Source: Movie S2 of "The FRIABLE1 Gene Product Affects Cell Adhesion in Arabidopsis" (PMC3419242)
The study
The authors characterise frb1, an Arabidopsis mutant found in a visual screen of T-DNA insertion seedlings for cell adhesion defects. They examine the mutant's tissues and cell walls, where the gene is expressed, and where its protein is located inside the cell.

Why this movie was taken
It is part of the subcellular localisation work, in which GFP-FRB1 is filmed untreated and after inhibitors. Transgenic plants express FRB1 with GFP fused to its N-terminus, under a constitutive promoter. The cells are in the hypocotyl of dark-grown seedlings, treated with 1 µM latrunculin B, an actin inhibitor, for 15 min. Single panel, confocal; GFP signal is shown in grey on black. One image every 3 s, 40 images, about 2 min. Scale bar 10 µm. Caption and file order both give this treatment, but the paper's text and captions disagree about the drug in the next movie (brefeldin A or oryzalin), so some doubt about the labelling remains.

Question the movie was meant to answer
How is the GFP-FRB1 signal distributed in cells treated with the actin inhibitor, and how does it behave over time?

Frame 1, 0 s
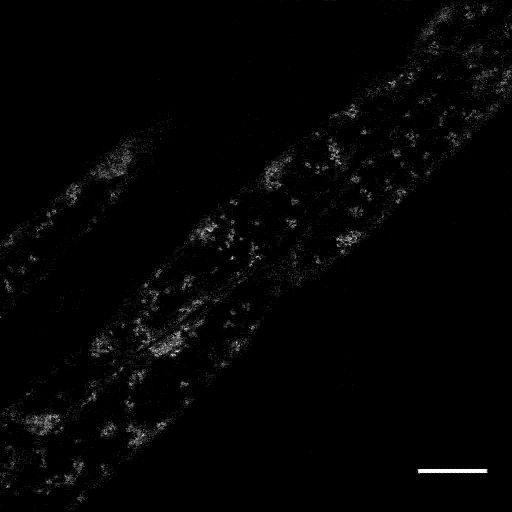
In dark-grown hypocotyls, cells elongate rapidly while the Golgi supplies matrix polysaccharides and glycoproteins to the wall that bonds neighbours together. FRB1 is needed for that adhesion, and its sequence places it in a plant family of putative O-fucosyltransferases. A relative, ESMERALDA1, is in the Golgi (PMC4958334), so a Golgi location would make sense. A large vacuole normally presses the cytoplasm into a thin peripheral layer with a few strands. In untreated plant cells, Golgi stacks are scattered through this layer and are carried along actin bundles by myosin XI motors in stop-and-go runs. Latrunculin B binds actin monomers, so filaments shrink as they turn over. The experiment asks whether the GFP-FRB1 compartments depend on actin for their distribution and movement.

After 15 min of drug, GFP-FRB1 is still in discrete bodies, in at least four cells of two adjoining files and in a separate neighbour. Single bodies are about 0.5 µm wide at half brightness, within reach of a Golgi stack, though other small organelles are not excluded without a marker. Many sit in groups of two to six. Others are packed into patches several micrometres long, mostly along the cell sides; separate bodies can be made out in the smaller patches but hardly in the largest. The patches may be stacks gathered as actin collapsed, or local pools of cytoplasm. Untreated cells of this line also crowd bodies into a thick strand, so crowding alone does not show a drug effect. Fainter diffuse signal along the edges may be ER or cytosolic fusion protein from constitutive expression. One frame cannot show whether movement has stopped.

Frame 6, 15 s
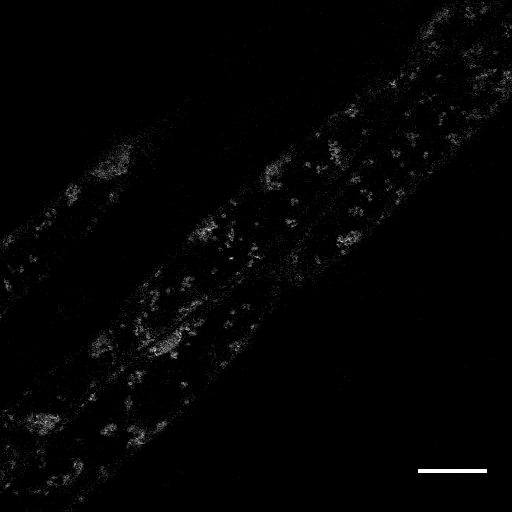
The GFP-FRB1 compartments have all but stopped travelling. Most isolated bodies in all the cells can be found again at each time point, typically shifted by only 0.1 to 0.15 µm over 15 s. In untreated cells of the same line, bodies followed in the same way typically move about 0.6 µm in 15 s, and some run several micrometres within two minutes. Normal pauses are unlikely to catch a whole population at once, so loss of the actin tracks used by myosin XI is the probable cause, though a general loss of energy supply would look similar.

The small wobble that remains is probably diffusion in cytoplasm, perhaps limited by attachment to the ER. The patches are already present at the start and keep their places, so they formed before filming. This stillness fits latrunculin better than oryzalin, because plant Golgi transport depends mainly on actin rather than microtubules. In the movie labelled as oryzalin the bodies do keep travelling, though that label is itself in doubt.

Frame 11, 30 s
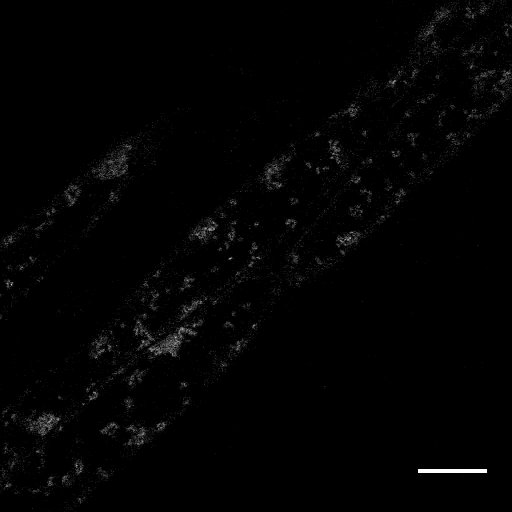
The GFP-FRB1 compartments stay stalled, so the arrest now covers 30 s, longer than a normal pause is likely to last across a whole population. Most isolated bodies keep their positions and the same neighbours, and none makes a sustained directed run. Streaming cytoplasm would have carried them along together, so bulk flow in this layer also seems to have largely stopped.

What motion remains is slow and local, but it does change the large patch beside the wall between the two cell files. A small group of bodies that lay just clear of this patch at 15 s closes the gap between about 18 and 30 s, covering well under 1 µm. The join gives the patch a pointed, triangular outline. Random jostling followed by sticking, or slow relaxation of a cytoplasmic pool, could do this without motors; overlap at a slightly different depth is also possible. So a patch can probably still gather close neighbours after long-range transport has stopped, though this does not settle how the patches first formed. Elsewhere the bodies remain discrete, so the compartments probably do not need continuous transport to hold together over this time.

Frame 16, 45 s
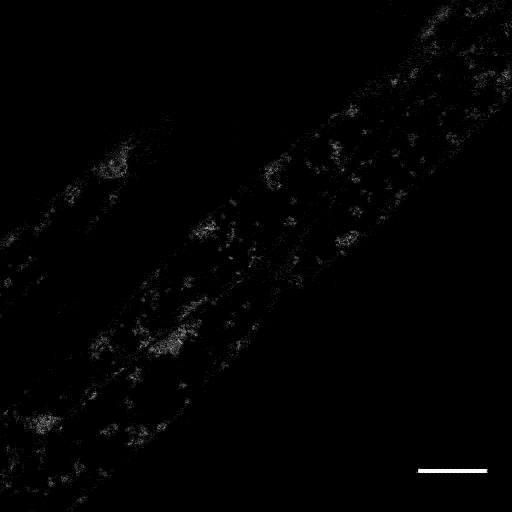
The GFP-FRB1 compartments remain stalled, and no directed run appears at any 3 s step. Their stillness is therefore not the net result of short trips out and back, at least at this sampling. They are not locked in place, however. The typical distance of a body from where it started grows slowly, from about 0.11 µm at 15 s to 0.15 µm at 30 s and 0.23 µm at 45 s. That is what slow, undirected wandering would give, and no limit to it has appeared yet. Such slow diffusion suggests strong drag from crowded cytoplasm, or a loose and mobile attachment such as the ER.

The large patch beside the wall keeps the triangular outline it had gained by 30 s, so that change was not a passing fluctuation. A string of small bodies still extends from its end along the wall. The other patches also persist, with no bodies seen travelling to them from a distance. Faint signal along the cell edges falls with the rest of the signal, which gives no evidence that FRB1 is leaving its compartments.

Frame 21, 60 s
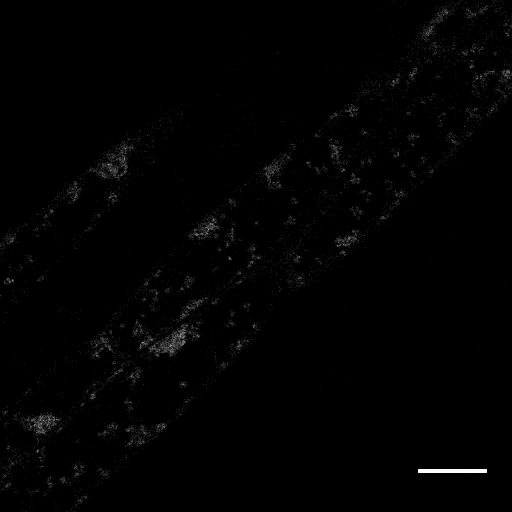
The GFP-FRB1 compartments are still stalled, and most isolated bodies lie within about half a micrometre of where they were 15 s ago, typically only about 0.1 µm away. Their net drift is therefore below roughly 0.03 µm per second, tens of times slower than a motor-driven Golgi run. The patches stay in place too. One hooked patch on the outer side of the upper file keeps its curved outline. The large patch beside the wall still carries its string of small bodies, whose far end is becoming fainter.

Stalled compartments need not be inactive ones. Transport of protein from ER to Golgi does not depend on actin or microtubules in plant cells where this was tested (cited in PMC7322076), so FRB1 could be exchanging within these stationary bodies; this movie cannot test that. Isolated bodies have lost almost half their starting signal without a clear rise between them, which suggests bleaching or focus rather than release of FRB1.

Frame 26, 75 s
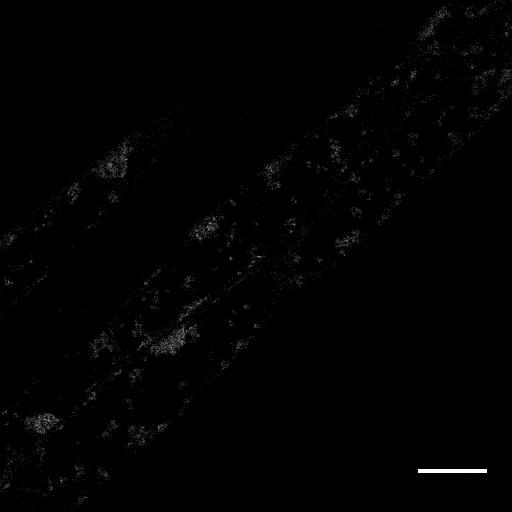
The GFP-FRB1 compartments remain stalled, now for 75 s, and no body makes a run; most also keep the same neighbours. Widely spaced bodies in the upper file move as little as those beside the patches, most shifting well under 1 µm since 60 s. Crowding by other bodies therefore cannot be what slows them. The restraint more probably comes from the surrounding thin cytoplasm or from the ER. In Arabidopsis leaf cells, Golgi bodies pulled with optical tweezers remodel the ER as they move (PMC4809892), so such a link is plausible here, though the ER is not marked.

The patches also stay put but are not rigid. The outermost body of the string at the end of the large patch comes to lie several tenths of a micrometre nearer the patch, or is replaced in focus by one nearer in. The patch in the neighbouring cell holds a triangular outline throughout this interval, at an unchanged area of about 16 µm², so it is not visibly gathering material. FRB1 signal stays concentrated in the bodies and patches, with no sustained rise in diffuse signal, so halting transport has not visibly redistributed the protein.

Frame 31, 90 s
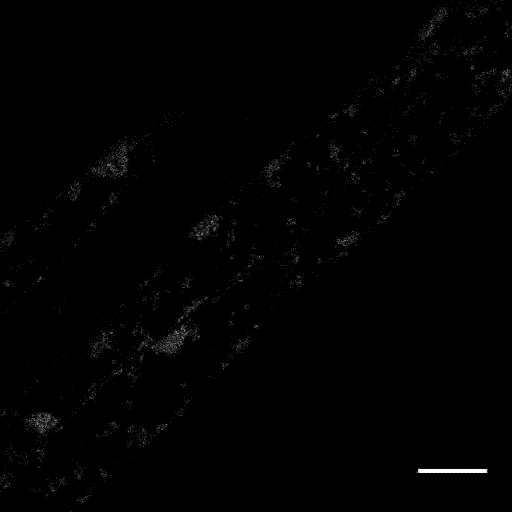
The GFP-FRB1 compartments remain stalled, so the arrest now spans 90 s in all the cells, with no sign of recovering. Isolated bodies mostly stay within about their own width of their 75 s positions. The large patches keep their sites but slowly tidy their edges. At the end of the large patch beside the wall, the string of loose bodies is now a compact group against the patch. Another patch beside the same wall, in the next cell along, loses its trailing arm and shortens from about 4.4 to 4.0 µm. Without actin pulling on it, a pool of cytoplasm or ER could round up like this, though the arm may partly have left focus.

If these bodies are Golgi stacks, stalling could matter for the wall, because each stack would supply only nearby membrane instead of spreading its cargo as it travels. In Arabidopsis, the spread of Golgi carrying cellulose synthase relies on intact actin, and disrupting actin slows delivery of the enzyme to the plasma membrane (PMC8745698). That makes drug-induced clustering plausible for these patches too, but secretion is not marked and their formation was not filmed.

FRB1 signal is fainter in many isolated bodies and along the cell edges at 90 s. Both dim together, so bleaching or focus is more likely than release into the cytoplasm.

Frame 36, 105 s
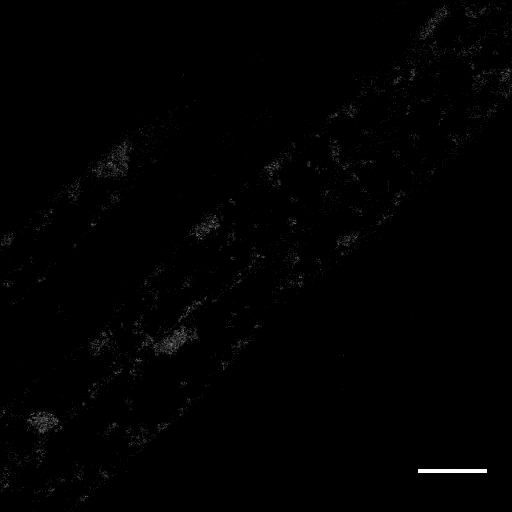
The GFP-FRB1 compartments remain stalled at 105 s, with no directed run in any of the cells. The row of bodies along the wall opposite the large patch also keeps its line, and nothing is seen moving along it. A dark gap, probably the wall, separates the row from the patch, so the two belong to different cells. The row is not working as a transport track, and is more likely peripheral cytoplasm pressed against the wall.

The patches alone could suggest brefeldin A, which aggregates endomembranes in some Arabidopsis cells. However, that drug mainly blocks vesicle traffic, so it would not readily explain why separate, intact bodies have also stopped. Actin loss explains this better.

Isolated bodies have fallen to about a third of their starting signal, while most large patches keep half or more. The patch in the cell beyond the end wall, and the row beside the wall, have dimmed as much as the isolated bodies, so not every crowded group keeps its signal. Bleaching probably explains most of the loss, with depth and focus adding differences between patches. FRB1 shows no clear release into the cytoplasm.

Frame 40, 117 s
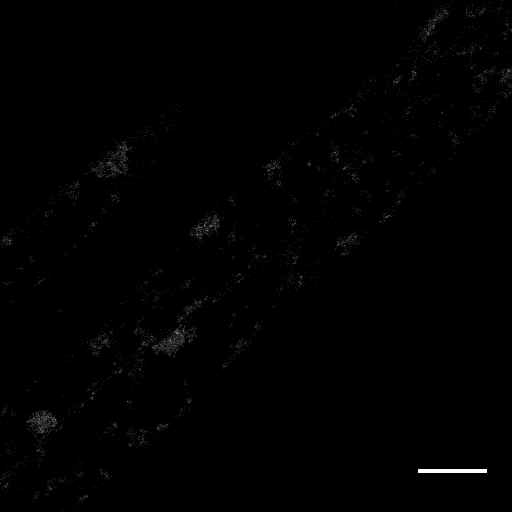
The GFP-FRB1 compartments stay stalled to the end of the movie, with no directed run or recovery of streaming in any of the cells. Isolated bodies that can still be followed mostly hold within about their own width over these 12 s. The row along the wall and all the large patches also keep their places.

This supports actin-dependent movement but does not identify the compartment, because plant mitochondria and peroxisomes also travel on actin. A Golgi marker or the response to brefeldin A would be more specific.

Slow wandering has continued throughout: bodies that could be followed and stayed separate have ended typically about 0.3 µm from where they began, still without an obvious limit. Inside the large patches the fine pattern no longer matches that of the first images, so their contents have rearranged even though the patches have not moved away. They could be clustered stacks, ER-rich membrane or pooled cytoplasm.

FRB1 stays concentrated in its compartments, so keeping it there probably does not need continuous movement, at least over two minutes.

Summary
In plant cells, Golgi stacks and many other organelles are normally carried through the thin peripheral cytoplasm by myosins running on actin. Latrunculin B takes away those tracks by binding actin monomers. GFP-FRB1, a putative O-fucosyltransferase needed for cell adhesion, is at 0 s in discrete bodies about 0.5 µm wide at half brightness, many in groups of two to six, and in patches several micrometres long. The patches therefore formed before filming.

The bodies had essentially stopped travelling by 15 s, and no directed run or streaming appeared through 117 s. What remains is slow, undirected wandering, typically about 0.1 µm in 15 s and 0.3 µm by the end. It keeps growing with time, so the bodies are strongly slowed, probably by crowded cytoplasm or ER attachment, but not shown to be confined. The patches held their sites while changing slowly. The large patch beside the wall took in a small group lying next to it at about 18–30 s, and the loose string at its end became compact by 90 s.

Signal fell throughout. Isolated bodies kept about a third by 105 s, and most large patches half or more. No compensating diffuse signal appeared, so bleaching, with some effect of focus, is likelier than release of FRB1. Nothing recovered within two minutes.

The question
GFP-FRB1 is unevenly distributed between scattered bodies, small groups and larger patches, with faint diffuse signal along cell edges. It is almost immobile. The frames at 0, 30 and 60 s show this best, because the same bodies can be matched; at 90 and 117 s mainly the patches and brighter bodies remain traceable.

The movie answers clearly how the signal behaves after this treatment. The companion movies strengthen the link to actin. Followed in the same way over about two minutes, bodies end typically about 0.5 µm from their start here, about 2 µm in untreated cells and 1.5 µm in the movie labelled oryzalin, and some move 5–8 µm in those two. These are single fields of different cells, actin is not marked, and some doubt remains about the labelling. The stillness fits latrunculin better than oryzalin or brefeldin A. Golgi identity fits but is not shown.

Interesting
Patches keep changing after long-range transport stops. One takes in a neighbouring group, and another beside the same wall rounds up from about 4.7 by 2.9 µm to 4.0 by 3.1 µm. Gathering may therefore need only slow wandering and sticking, or relaxation of a pool of cytoplasm or ER without actin tension. Confidence is moderate for the joining and low to moderate for the rounding, since other patches do not clearly follow and focus may contribute. Z-stacks with ER, Golgi and actin markers, plus drug washout, would test it.

Four of the five patches measured keep their signal better than the isolated bodies; the fifth, in the cell beyond the end wall, dims just as much. Patches that last may be thicker, or hold FRB1 that exchanges within a larger membrane pool. The difference is clear but its cause is not. Photobleaching single bodies and parts of patches in focus-locked stacks would separate these.

Some bodies look hollow or ring-like. In early images several of these are groups of small bodies set in an arc or ring. They could be clustered stacks, or parts of one compartment near the resolution limit. In Arabidopsis, ER exit sites can form a beaded ring around a Golgi stack (PMC7322076), but nothing here shows that FRB1 marks them. Confidence is moderate for the grouping and low for the cause. Super-resolution imaging with cis- and trans-Golgi and ER exit site markers would test it.

